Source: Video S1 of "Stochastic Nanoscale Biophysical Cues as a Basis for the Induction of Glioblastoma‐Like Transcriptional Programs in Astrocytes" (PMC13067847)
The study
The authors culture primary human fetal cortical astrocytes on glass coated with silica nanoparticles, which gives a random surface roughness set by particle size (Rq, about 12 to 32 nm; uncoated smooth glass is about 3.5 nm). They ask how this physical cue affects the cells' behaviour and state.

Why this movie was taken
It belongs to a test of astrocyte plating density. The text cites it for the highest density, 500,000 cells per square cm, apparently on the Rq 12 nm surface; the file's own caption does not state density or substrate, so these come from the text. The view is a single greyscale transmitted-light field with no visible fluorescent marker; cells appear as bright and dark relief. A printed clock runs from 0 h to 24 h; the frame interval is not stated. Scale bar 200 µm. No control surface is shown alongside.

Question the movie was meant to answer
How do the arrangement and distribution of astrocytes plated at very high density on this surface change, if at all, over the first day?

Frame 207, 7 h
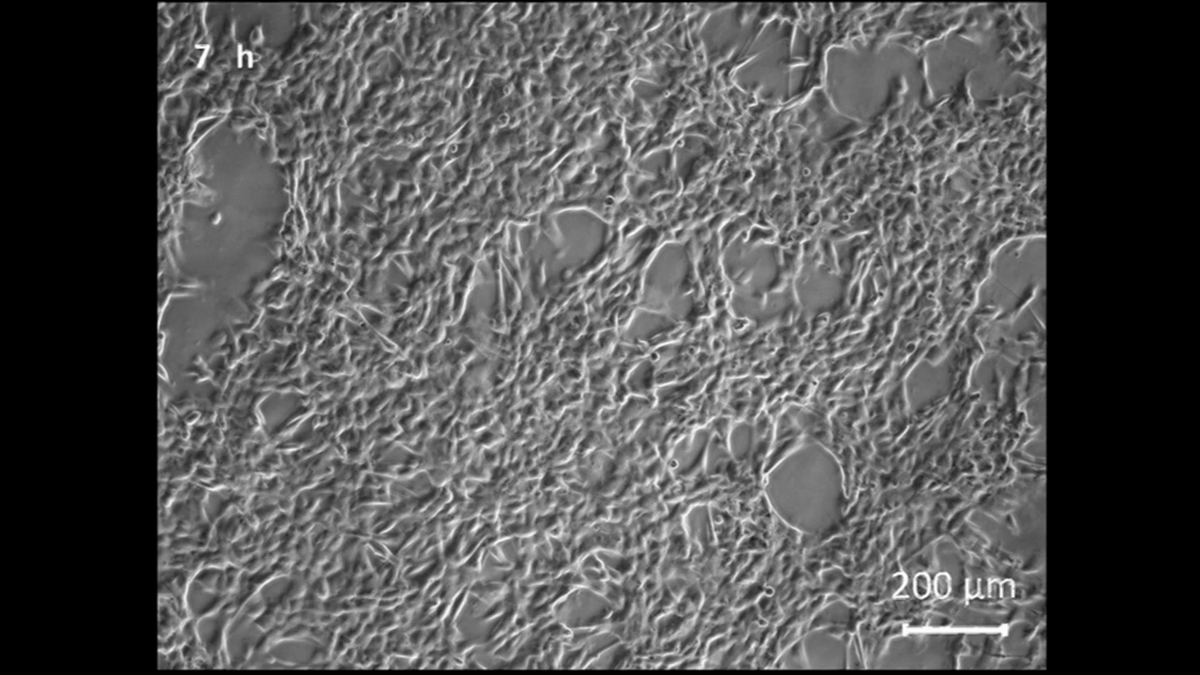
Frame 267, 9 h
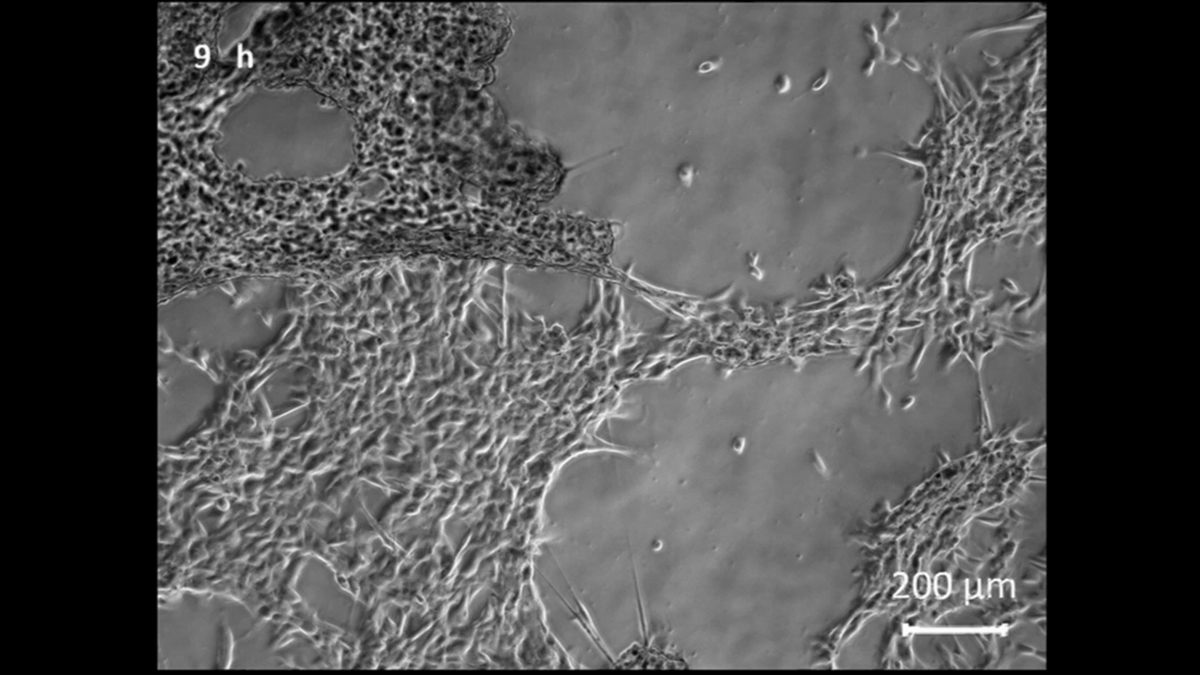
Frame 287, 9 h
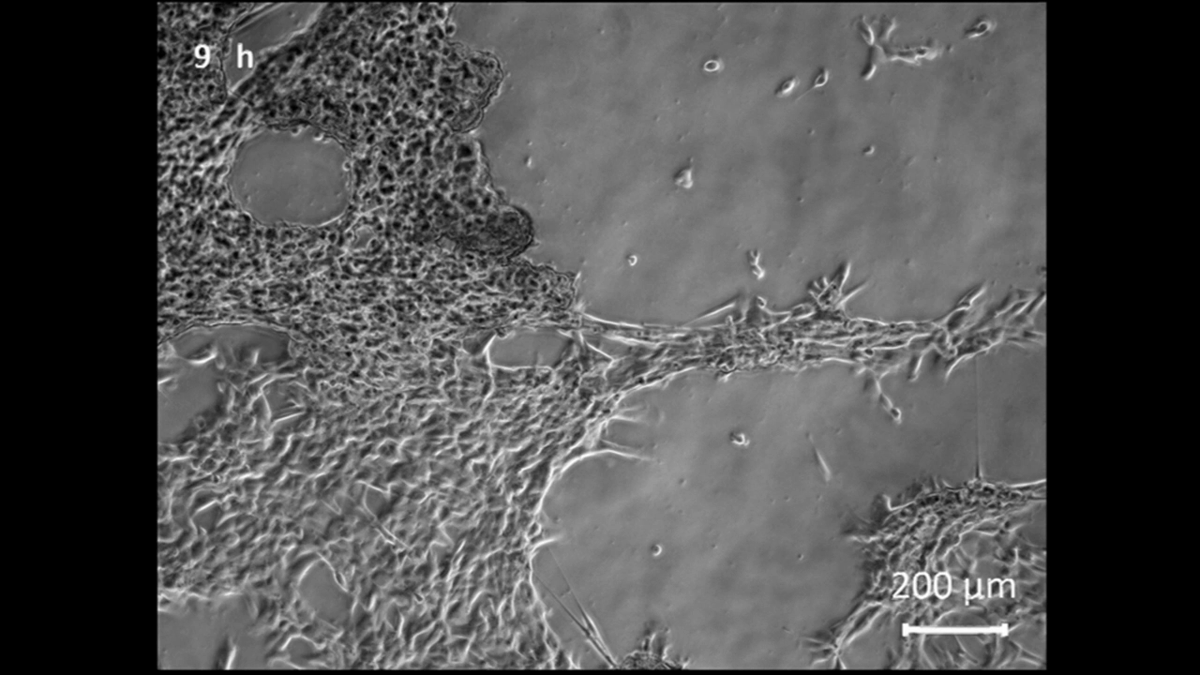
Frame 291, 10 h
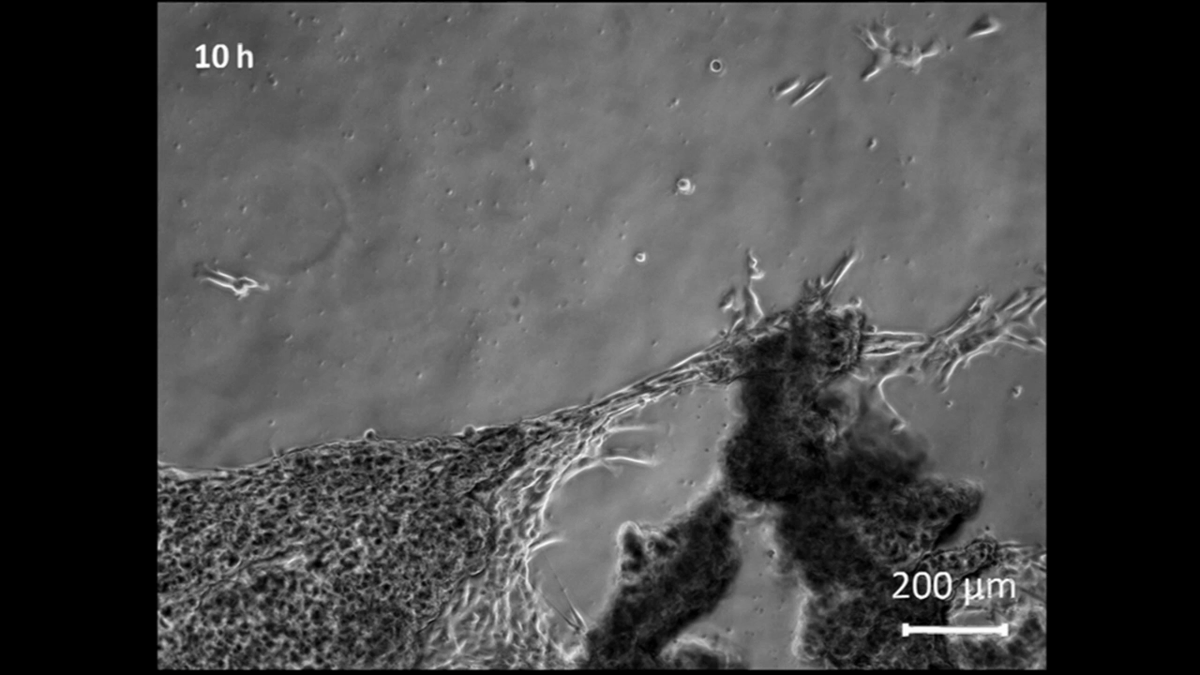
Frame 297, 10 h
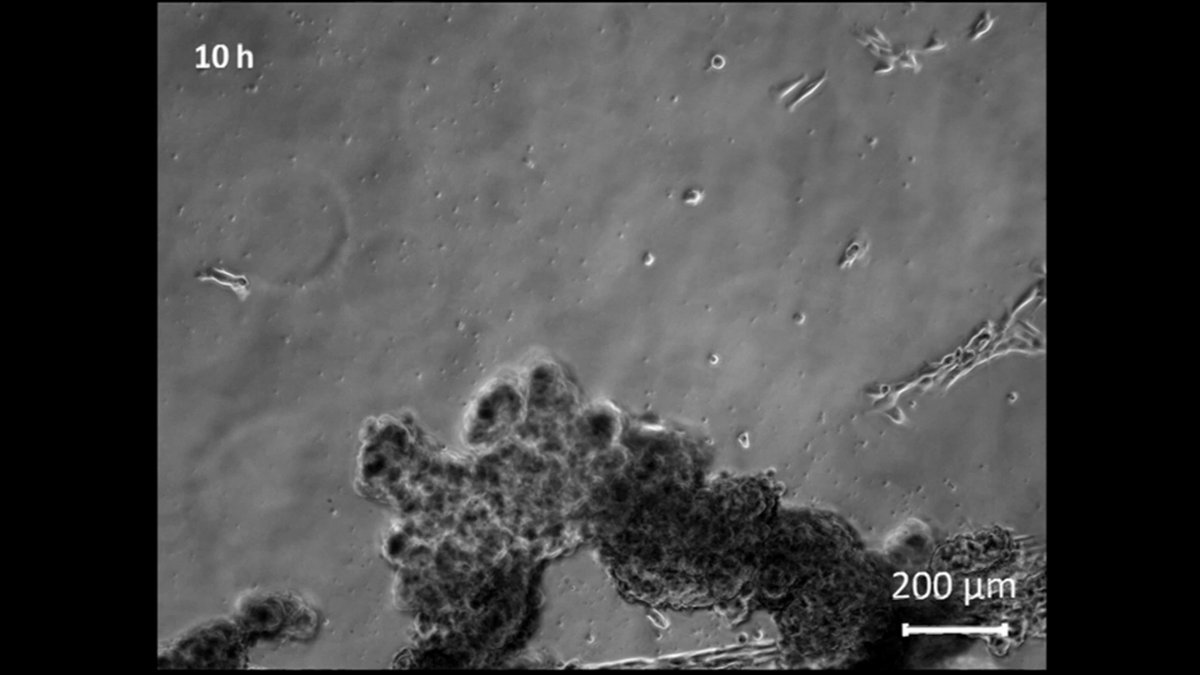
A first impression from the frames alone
A row of separate gaps appears to mark the future tear line, like a perforation. Between about 6 and 8 h several separate gaps lie in a loose row across the sheet, with others scattered elsewhere. By 9 h the upper-left slab detaches with its lower border close to that row, while the layer below stays anchored, and the cord forms along the same band. The notes treat gap growth and slab peeling separately. If the row preceded and set the tear, the sheet failed by linking of aligned defects, as in ductile fracture, and its failure path was readable 1-3 h ahead. The link between row and tear is inferred from position only, and this is one field.

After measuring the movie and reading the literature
Gap row did not become the tear line
In the one field filmed, several gaps lie in a loose row before a crowded layer of astrocytes peels off, but the layer did not break along that row: the lifting front was near it in one image and well past it 20 minutes later, and the free edge ended about 0.35 mm away.

Limits first: this is one field and one peeling event, three images long. No second movie shows a sheet, so neither repetition nor cause can be tested.

A very dense layer of astrocytes covers the glass for about five hours, opens gaps, peels and gathers into dark masses. The first reader saw a row of gaps at 6-8 h and proposed that it marked the later tear, like a perforation.

The gaps are real. Images come about every 20 minutes. There are 17-21 gap regions at 181-211, and at 193 and 203 seven of 19 counted lie in a 60-pixel horizontal band. Whether this is a row is less sure: p is about 0.01 for a horizontal band fixed beforehand, but 0.25-0.43 when any direction may be chosen.

The tear reading fails on three counts. First, the lower border at 9 h is a passing position. Matching each image to the next shows moved or lifted cells above y about 260-330 at 263-273, and above about 425 at 273-285, some 200-320 µm further down. Second, the 350 µm of sheet between the left and centre gaps never held a gap and shows no bare ground up to 285. Third, by 10 h the free edge lies about 350 µm below the row and crosses none of the earlier gaps.

The cord has a simpler origin. One opening grew from the top edge and took in the right-hand row gaps; another began below the row. The cord is the strip left between them.

Some measurements favour the first reader. At 9 h the border meets the upper margins of two row gaps. It is among the closest 1-3% of vertical positions to the gaps at 193-211. Its overlap with gaps at 193-223 has p 0.06-0.10, and centroids are closer than chance to border plus cord in two of seven images. These tests are uncorrected and chosen after seeing the border. Gaps may have guided or delayed the front for a moment; a 20-minute interval cannot tell that from passing by. The border is also sharp in that one image, so a fold or overlap there is possible.

The paper prints this field as Supplementary Figure 7 and says only that detachment starts as early as 10 h. Holes, detachment and clustering driven by contraction are described in smooth muscle sheets (PMC10008632). This movie resembles that process; contraction here is inferred. Gaps confirmed; perforation not supported.

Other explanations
1. Perforation, i.e. linking of aligned gaps. For: horizontal band p about 0.01; border overlap p 0.06-0.10; distance rank 1-3%. Against: left and centre gaps never join; the bridge stays unbroken; only the two rightmost row gaps lastingly fuse with each other (by 223) before being absorbed from above; the centre gap and its neighbour, briefly merged in the mask at 233, are still split by a strand at 263; final edge elsewhere. About 5%.
2. Gaps briefly pin or guide the lifting front without a tear. For: front and border meet two gap margins at 273 and the distance rank above. Against: one image only, passed by the next; 20 min sampling cannot tell pausing from passing. About 13%.
3. Imaging or splice artefact. For: each image is held 6-12 file frames. Against: fixed debris and about 3 px drift show one continuous field. About 2%.

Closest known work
Nearest opened: PMC10008632 (passages): dense smooth muscle sheets; contractile force opens a hole, modelled as brittle viscoelastic fracture, then dewetting into 3D clusters; blebbistatin slows detachment. Same: dense sheet, holes, detachment, clusters. Differs: cell type, surface; nothing in the passages read on a row of holes predicting a tear.
PMC13469578 (passages): model of spontaneous hole formation in monolayers near nematic defects; targets isolated holes, so it does not test linking of aligned ones.
PMC13274700 (abstract opening only): fibroblast sheets contract anisotropically on detachment.
Searches 18, 19, 20, 22-25 and 29 returned no paper on a gap row setting a tear path in a cell sheet. What is left as new: nothing established; only the untested possibility that gaps guide a lifting front.

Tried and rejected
Free-direction line scan for alignment (null). Centroid-to-border distances (null for border alone; 2 of 7 images below 0.05 for border plus cord). Border shift tests (weak). Positive control: gaps at 193 overlap gaps at 203-263 above chance (0.81 v 0.08 at 203; p at most 0.004 through 263) but not at 285, p 0.54. The first 10 h edge test was spoiled by cell debris at x 200-260 and redone. Large-patch template matching across the slab was weak (r about 0.2-0.4); replaced by the local matching map. Automatic tracing of the 285 border is unreliable at x 310-490, where no sharp step exists.

